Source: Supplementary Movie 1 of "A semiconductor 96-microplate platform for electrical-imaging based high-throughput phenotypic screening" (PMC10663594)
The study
The authors build a 96-well plate with a chip of 64 × 64 gold electrodes (25 µm pitch, 1.6 × 1.6 mm) under each well, and use it to image live, unlabelled cells by electrical impedance inside an incubator.

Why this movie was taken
To follow untreated cultures of different cell types after seeding. These are impedance maps, not optical images. Red: vertical field (VF) 250 Hz, labelled barrier; green: VF 16 kHz, labelled flatness; blue: inverse of lateral field (LF) 16 kHz, labelled detachment. Each square is one well. Columns, left to right: MDCK, MDCK-SD (both canine kidney), hCMEC/D3 (brain endothelium), Caco-2 (colon), Calu-3 (airway), MCF-7 (breast), A549 (alveoli), T84 (colon), HT-29 (colon), MDA-MB-231 (breast), K-562 (leukemia, suspension). Rows: seeding density, low (top) to high (bottom), typically 10,000 to 40,000 cells/well. Spilled plate epoxy can appear yellow. Printed clock 0.00 to 47.25 h after seeding; scale bar 500 µm.

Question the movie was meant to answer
How do the impedance images of each cell type change over time, and do they depend on cell type and seeding density?

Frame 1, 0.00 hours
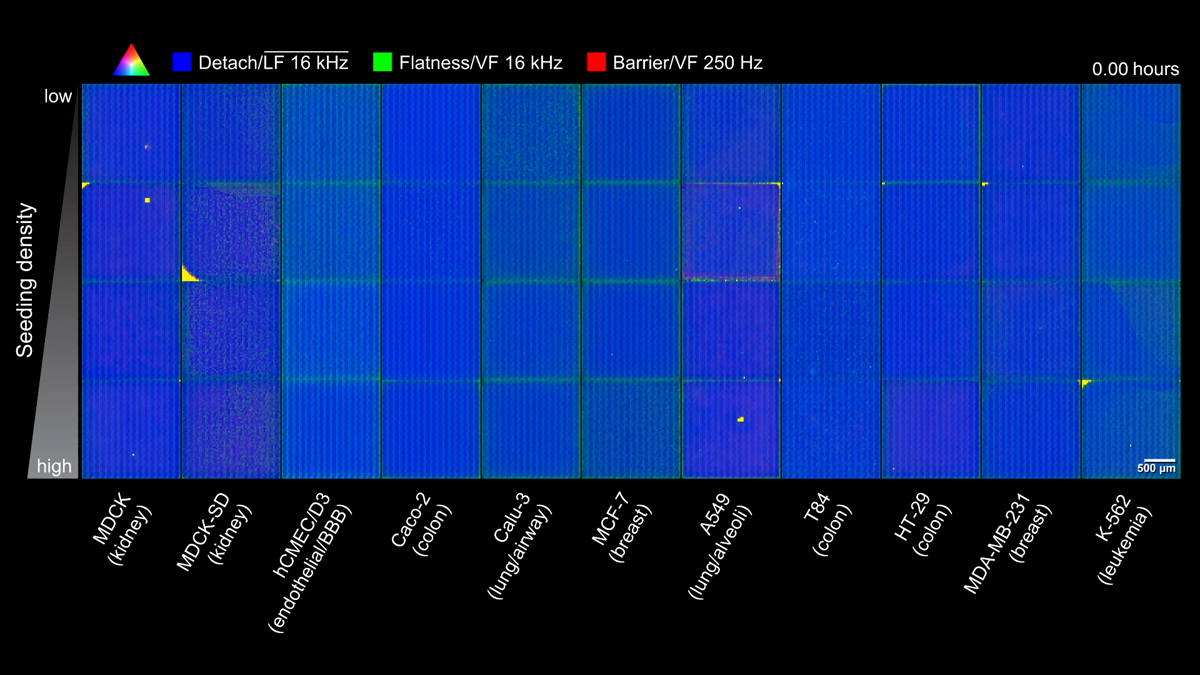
These wells test how dissociated cells rebuild a tissue sheet. After seeding, adherent cells normally settle, bind the surface through integrins, flatten and divide until they meet. Epithelial and endothelial cells can then join through cadherins and seal the gaps with tight junctions. At 250 Hz, plasma membranes act as insulators, so vertical current must escape beneath and between cells, and the barrier signal rises as those paths narrow. At 16 kHz, more current couples through the membrane capacitance, so the vertical signal depends more on cell shape and coverage, read here as flatness. The lateral field senses the space just above the electrodes, so its inverse stays high where no cell is attached. The panel runs from junction-forming kidney, colon and airway lines to the more mesenchymal MDA-MB-231 and the non-adherent K-562, each over a density range.

At 0 h the detachment signal dominates almost every well, including K-562, so cells have barely engaged the surface and no barrier-forming sheet exists. Fine flatness speckle in MDCK-SD, sparsest Calu-3 and densest MCF-7 more likely reflects uneven electrodes than single cells making first contact, since it does not follow seeding density. No consistent density trend is visible yet. The solid corner patches are probably epoxy, not cells.

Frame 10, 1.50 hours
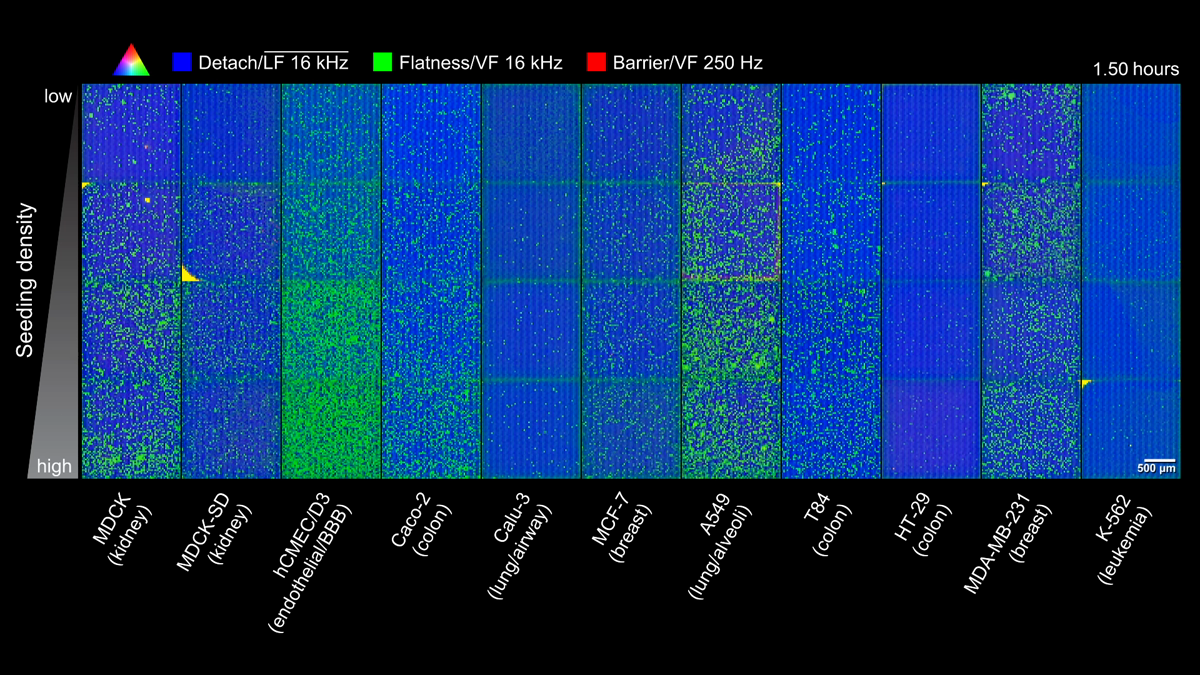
Adherent cells are now gripping and spreading on the electrodes, at a pace set by cell type. hCMEC/D3 goes first, its flatness signal rising almost at once and most strongly in the two densest wells. MDA-MB-231, A549, Caco-2 and T84 follow as scattered spots, and MDCK catches up later. MCF-7 and MDCK-SD remain sparse, and Calu-3 and HT-29 have barely begun.

Proliferation is too slow to explain this; integrin binding followed by actin-driven flattening probably does. K-562 should also have settled but stays near baseline, suggesting that resting on the surface is not enough. Density raises coverage in hCMEC/D3, MDCK, Caco-2 and T84; Caco-2 cells cover about 13% of their sparsest well and half of their densest. MDA-MB-231 breaks the order, spreading earliest in its second-sparsest well, so density is not the only influence.

No barrier signal accompanies the spreading: most wells keep wide gaps, and even hCMEC/D3, which covers about nine-tenths of its densest well, has not sealed.

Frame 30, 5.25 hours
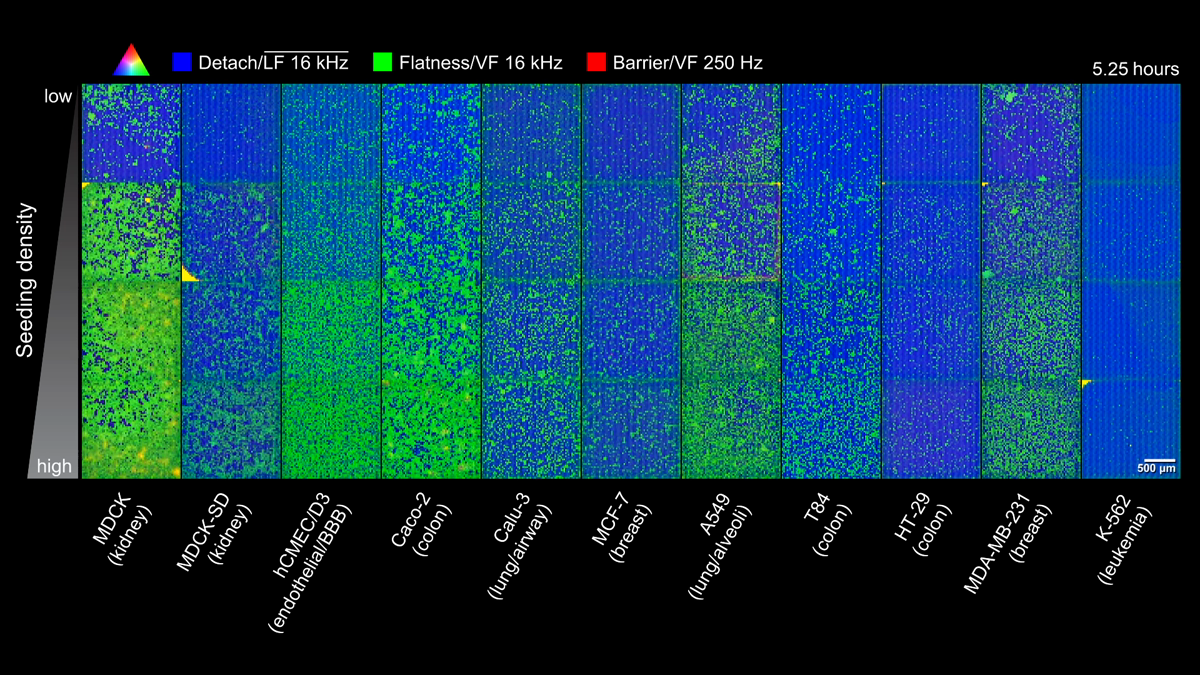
MDCK cells are the first to turn a spread layer into a sealing one. In the two densest wells they close most gaps by about 3.75 h, and barrier signal then appears in patches by 5.25 h, mainly where coverage is already continuous. Probably E-cadherin contacts pull neighbours together and tight junctions assemble behind them, although closer adhesion to the electrodes would also raise the signal. Local contact matters more than nominal density: both wells still have about 6–8% bare area, gathered on one side, and the densest well starts sealing at the opposite side. The sparsest well remains scattered.

Caco-2 cells merge into coarse islands, T84 into smaller clusters, suggesting strong cell–cell adhesion. MDCK-SD now spreads into a faint network at higher density, while Calu-3 gains scattered attached cells.

A549 cells keep filling gaps and cover almost 90% of their second-densest well, and hCMEC/D3 covers its dense wells and plateaus. Neither shows clear barrier, so coverage alone does not seal; hCMEC/D3 reaches only about 12 Ω·cm² in other work (PMC4176484). K-562 stays at baseline.

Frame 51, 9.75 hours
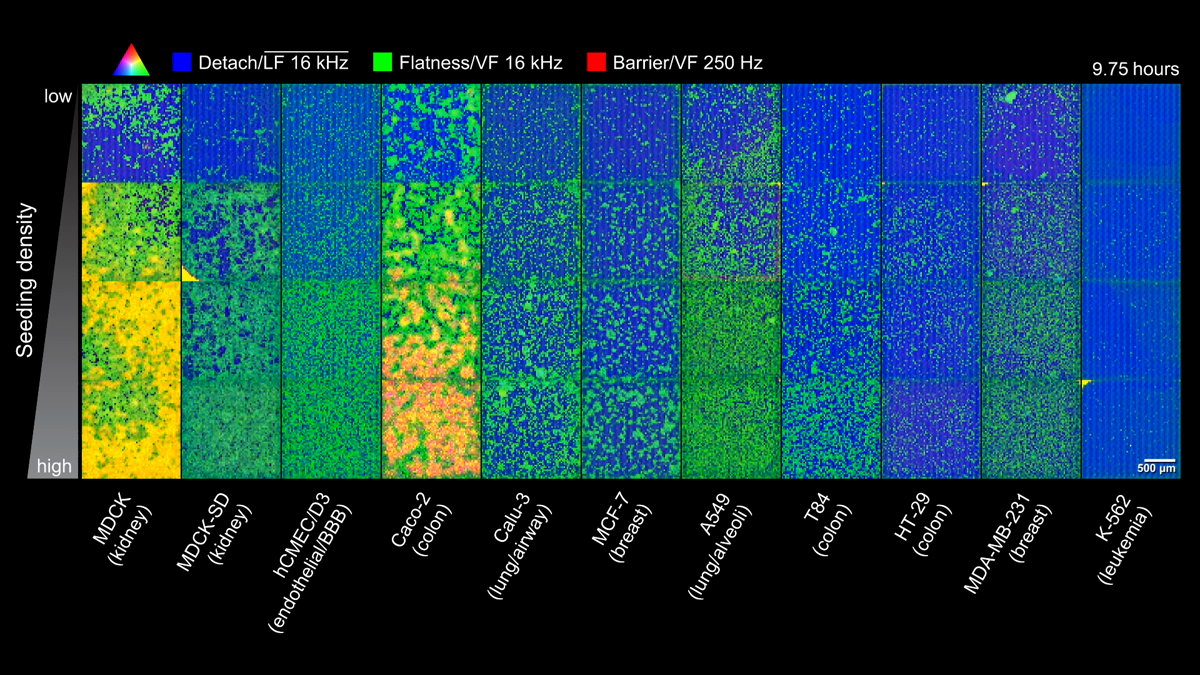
MDCK and Caco-2 cells are now sealing, but by different routes. In MDCK, barrier signal spreads outward from existing patches across most of the second-densest well, then along the edges of the densest and into one side of the next sparser well. Tight junctions probably mature as neighbours close each gap. Caco-2 cells seal within islands while bare gaps remain: signal appears in the densest well at about 6.75 h and covers more than half of it by about 9 h, with sparser wells following. Barrier is therefore a local property, and density mainly sets when neighbours meet. Caco-2's sealed regions keep more detachment signal than MDCK's, perhaps because compacting cells sit less tightly on the electrodes.

MDCK-SD cells merge into a nearly continuous sheet at high density, yet without barrier, so junctions or basal adhesion probably lag. MCF-7 and Calu-3 gather into coarser clusters, consistent with cohesion. Flatness in dense hCMEC/D3 wells now declines slightly while detachment rises, perhaps through cell rounding or remodelling. K-562 stays at baseline.

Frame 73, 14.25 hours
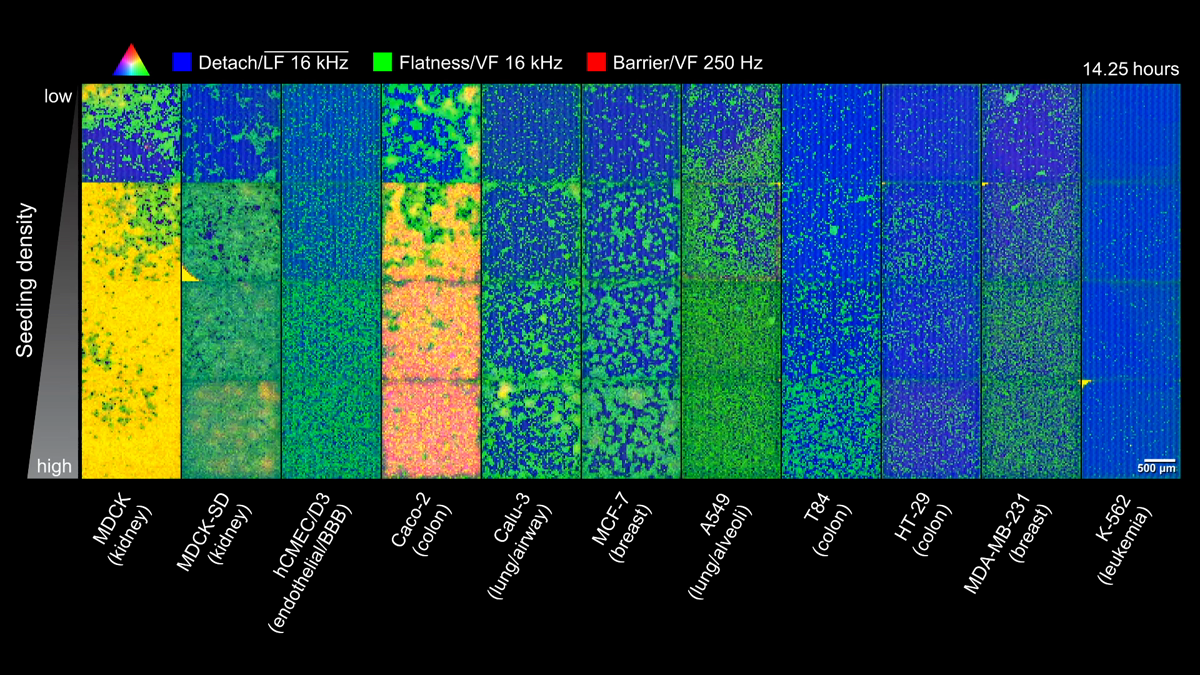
MDCK and Caco-2 cells are now joining their sealed patches into near-continuous barriers, while MDCK-SD starts to seal after a long delay. MDCK barrier signal takes over most of the three denser wells, advancing from sealed regions into the last leaky patches, probably as spreading closes gaps and neighbours complete their junctions. Caco-2 islands fuse, first in the densest well by about 12 h, then in the next by about 13.5 h. The densest Caco-2 sheet also shifts toward detachment relative to flatness, perhaps because crowded cells grow taller or loosen basally.

Dense MDCK-SD was nearly continuous by 9.75 h, yet faint, patchy barrier appears only from about 11.25–12 h, supporting the idea that junctions or basal adhesion lag behind coverage. Its sparser wells are still filling gaps.

Calu-3 gains barrier in one thick cluster of its densest well, so local packing can suffice. MCF-7 islands enlarge and merge without clear sealing. The other lines change little, and K-562 stays at baseline.

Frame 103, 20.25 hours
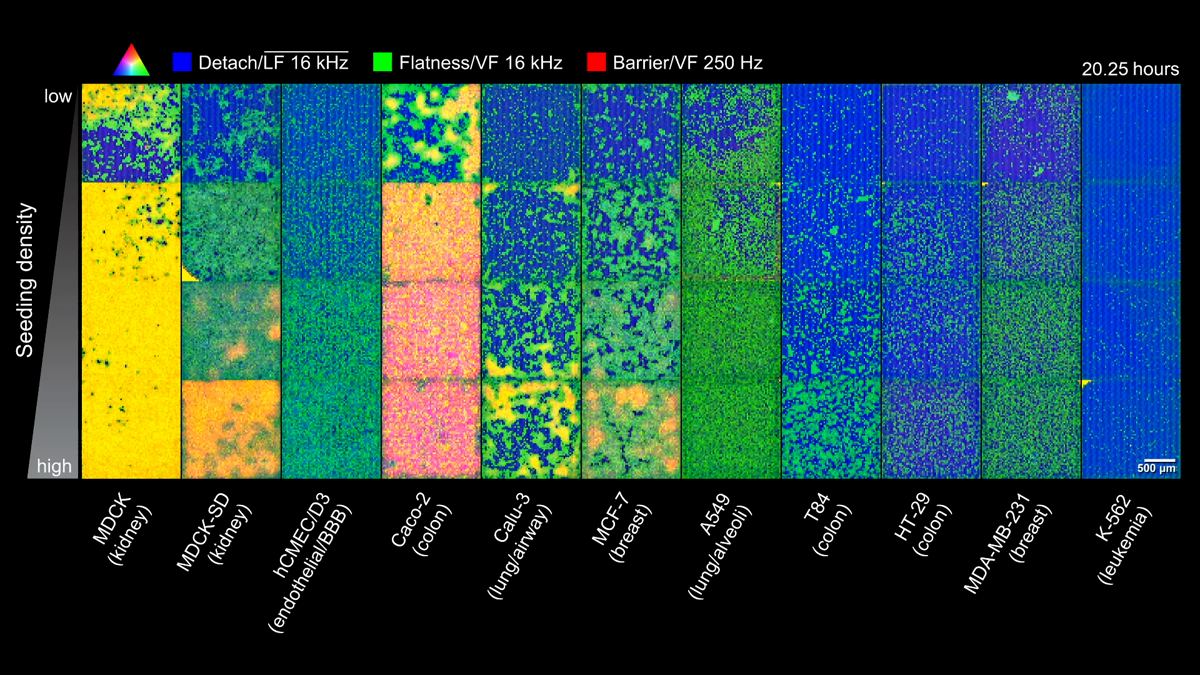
MDCK-SD cells now complete their delayed sealing. In the densest well, barrier patches strengthen along one edge and in interior foci from about 15 h, then expand and fuse across most of the sheet. The next well follows with isolated foci from about 16.5 h, while the third is nearly covered yet unsealed. Sealing therefore probably needs local packing beyond mere contact, with proliferation or crowding helping junctions mature.

MCF-7 cells, which earlier lacked clear sealing, gain barrier patches in their densest well from about 16.5 h. Calu-3 barrier spreads through thick clusters despite large bare gaps. In the sparsest Caco-2 well, island interiors seal while rims stay flat and leaky, consistent with packed centres and spreading edges, although current beneath rim cells also has a shorter escape route.

Caco-2's third-densest well closes nearly completely, and MDCK fills most remaining holes in its denser wells. hCMEC/D3, A549, T84, HT-29 and MDA-MB-231 still show no clear sealing, and K-562 stays at baseline.

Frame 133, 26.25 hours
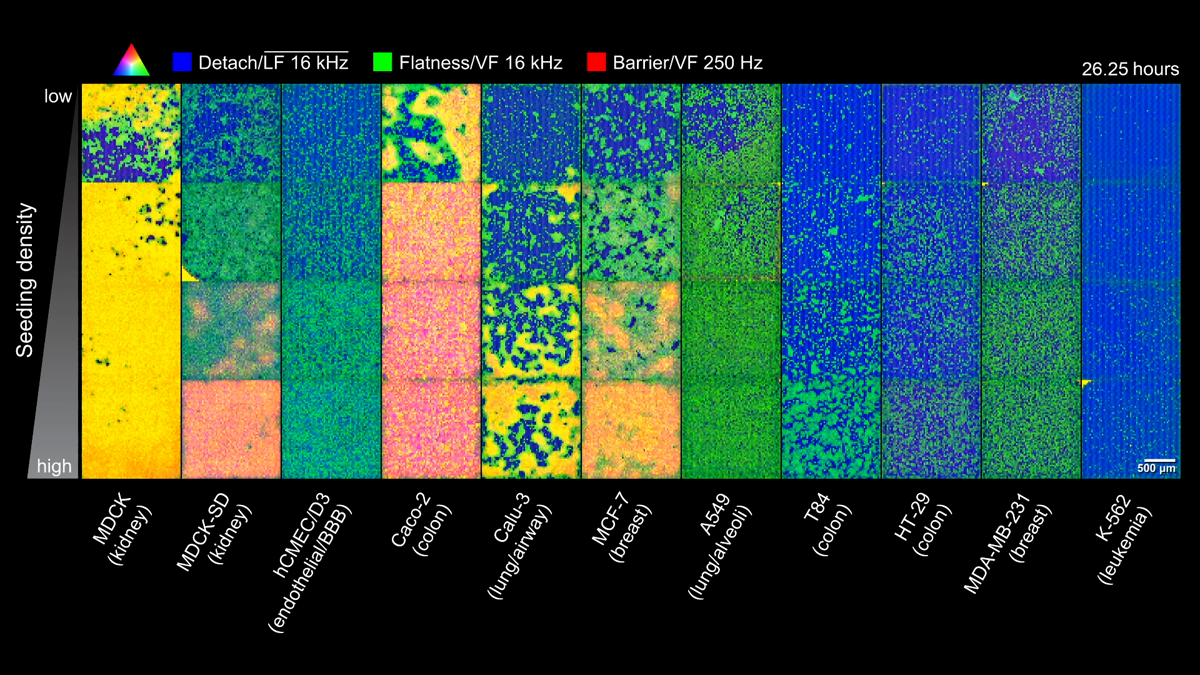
MCF-7 cells now complete a sheet-wide barrier, in the way MDCK-SD did a little earlier. In the densest MCF-7 well, sealed patches expand inward and fuse, leaving mainly a central leaky area at about 24.75 h that is nearly closed by 26.25 h. The next well gains its own patches while small bare gaps remain. Densest MDCK-SD also finishes sealing, then shifts toward detachment as Caco-2 did, perhaps as crowded cells become taller. In its next well, foci weaken at about 22.5 h before broader patches return, and a small patch of the densest Caco-2 sheet weakens from about 20–21 h and reseals by 26 h. Early barriers are therefore probably reversible, although the three denser Caco-2 wells also shift together at 24 h, which suggests shared handling.

Calu-3 cells thicken their clusters into a sealed network around persistent gaps, suggesting cohesion outpaces spreading. In the sparsest Caco-2 well, one sealed margin advances as a front behind a flat, leaky rim, and the sparsest MDCK well seals only in its crowded half, both supporting the packed-centre idea.

T84 clusters merge at high density without sealing. A549, HT-29 and MDA-MB-231 slowly fill gaps, and K-562 stays near baseline.

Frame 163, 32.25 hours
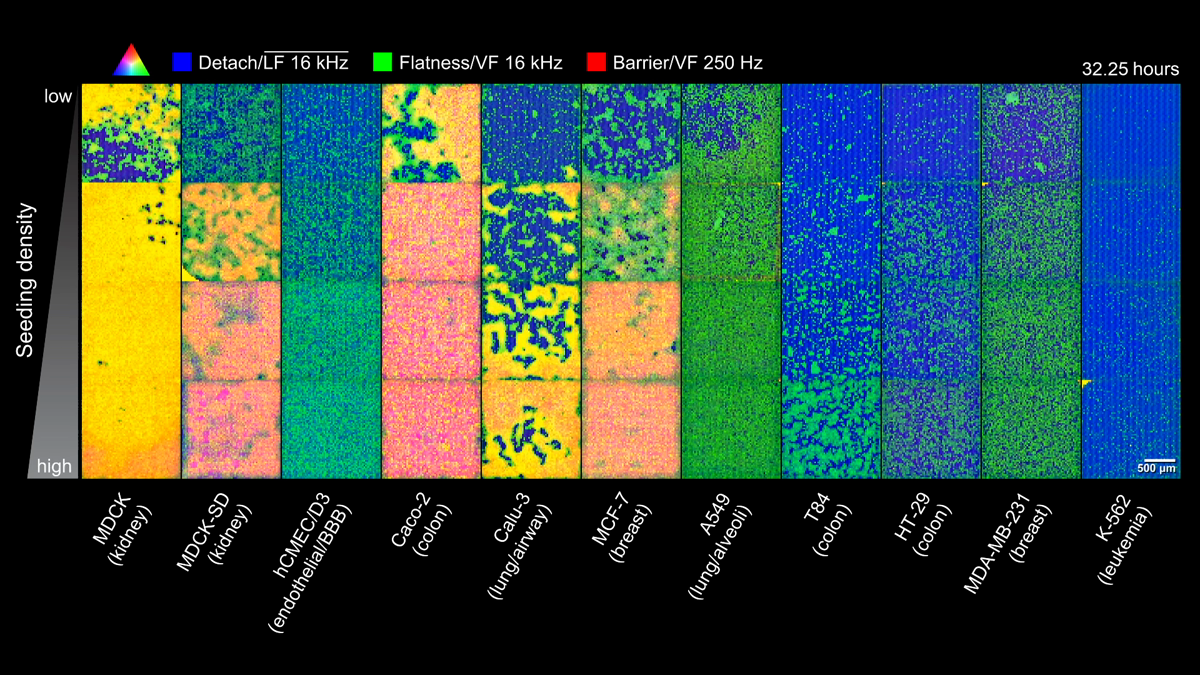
MDCK-SD cells now seal a third, sparser well while their earlier barriers begin to reopen in places. In the second-sparsest well, flatness creeps up first while a faint barrier background fades, then barrier foci appear from about 28.5 h and fuse into a network covering about 80% of the sheet by 32.25 h. Detachment falls in step with the barrier, so tighter basal adhesion and junction sealing cannot be put in order here. The next denser well is nearly sealed by about 30.75 h, but a new leaky patch opens by 32.25 h. Small leaks also appear in the densest well, so even completed barriers are reversible. Small spots there, about 5% of the sheet, keep barrier but lose flatness; they may be domes, where ion and fluid transport lifts a sealed sheet, though crowding could also do this.

Calu-3 cells close gaps fastest around the densest well's margins, leaving a central cluster of holes. MCF-7's second-densest well almost completes its barrier, and sealed Caco-2 islands join in the sparsest well. hCMEC/D3, A549, T84, HT-29 and MDA-MB-231 remain unsealed.

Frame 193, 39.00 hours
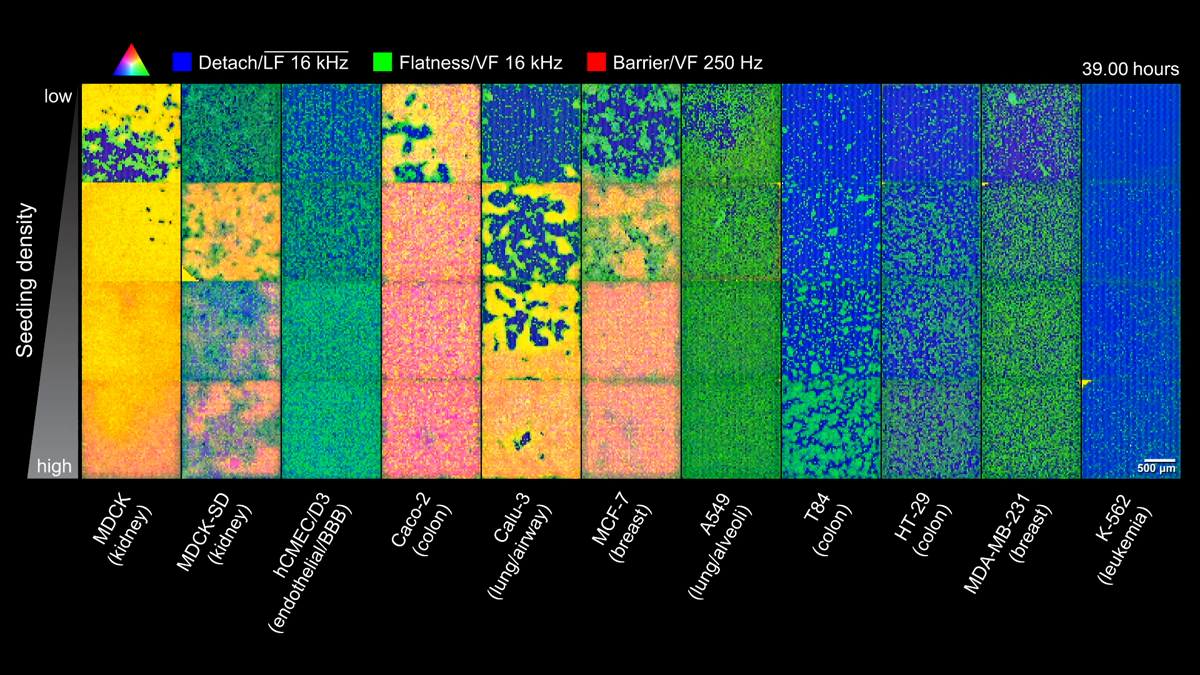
MDCK-SD cells now lose barrier across the second-densest well, with leaks spreading and merging from the patch open at 32.25 h until more than three-quarters of the sheet leaks by 39 h. The sheet still gives patchy flatness signal rather than broad bare holes, so loosened junctions or basal lifting is likelier than wholesale cell loss. If "SD" means Superdome, a strain selected for large domes (PMC3209442), fluid pumped beneath the cells could widen the basal cleft and drop the 250 Hz signal even with intact junctions. The densest well lags: leaks spread but most regions hold, while the possible domes increase until about 35 h and then mostly fade. The second-sparsest well tightens until about 36–37 h, then dulls in patches. Density therefore sets when a well seals, but not a simple order of loosening, because the second-densest sheet fails before the densest.

MDCK cells keep their barrier but lose relative flatness across both densest wells, probably as they pack and grow taller. Calu-3 nearly closes its densest well, showing the same shift. Caco-2 and MCF-7 extend sealed islands, but faint leaks open in the centre of the densest MCF-7 sheet. The other lines remain unsealed.

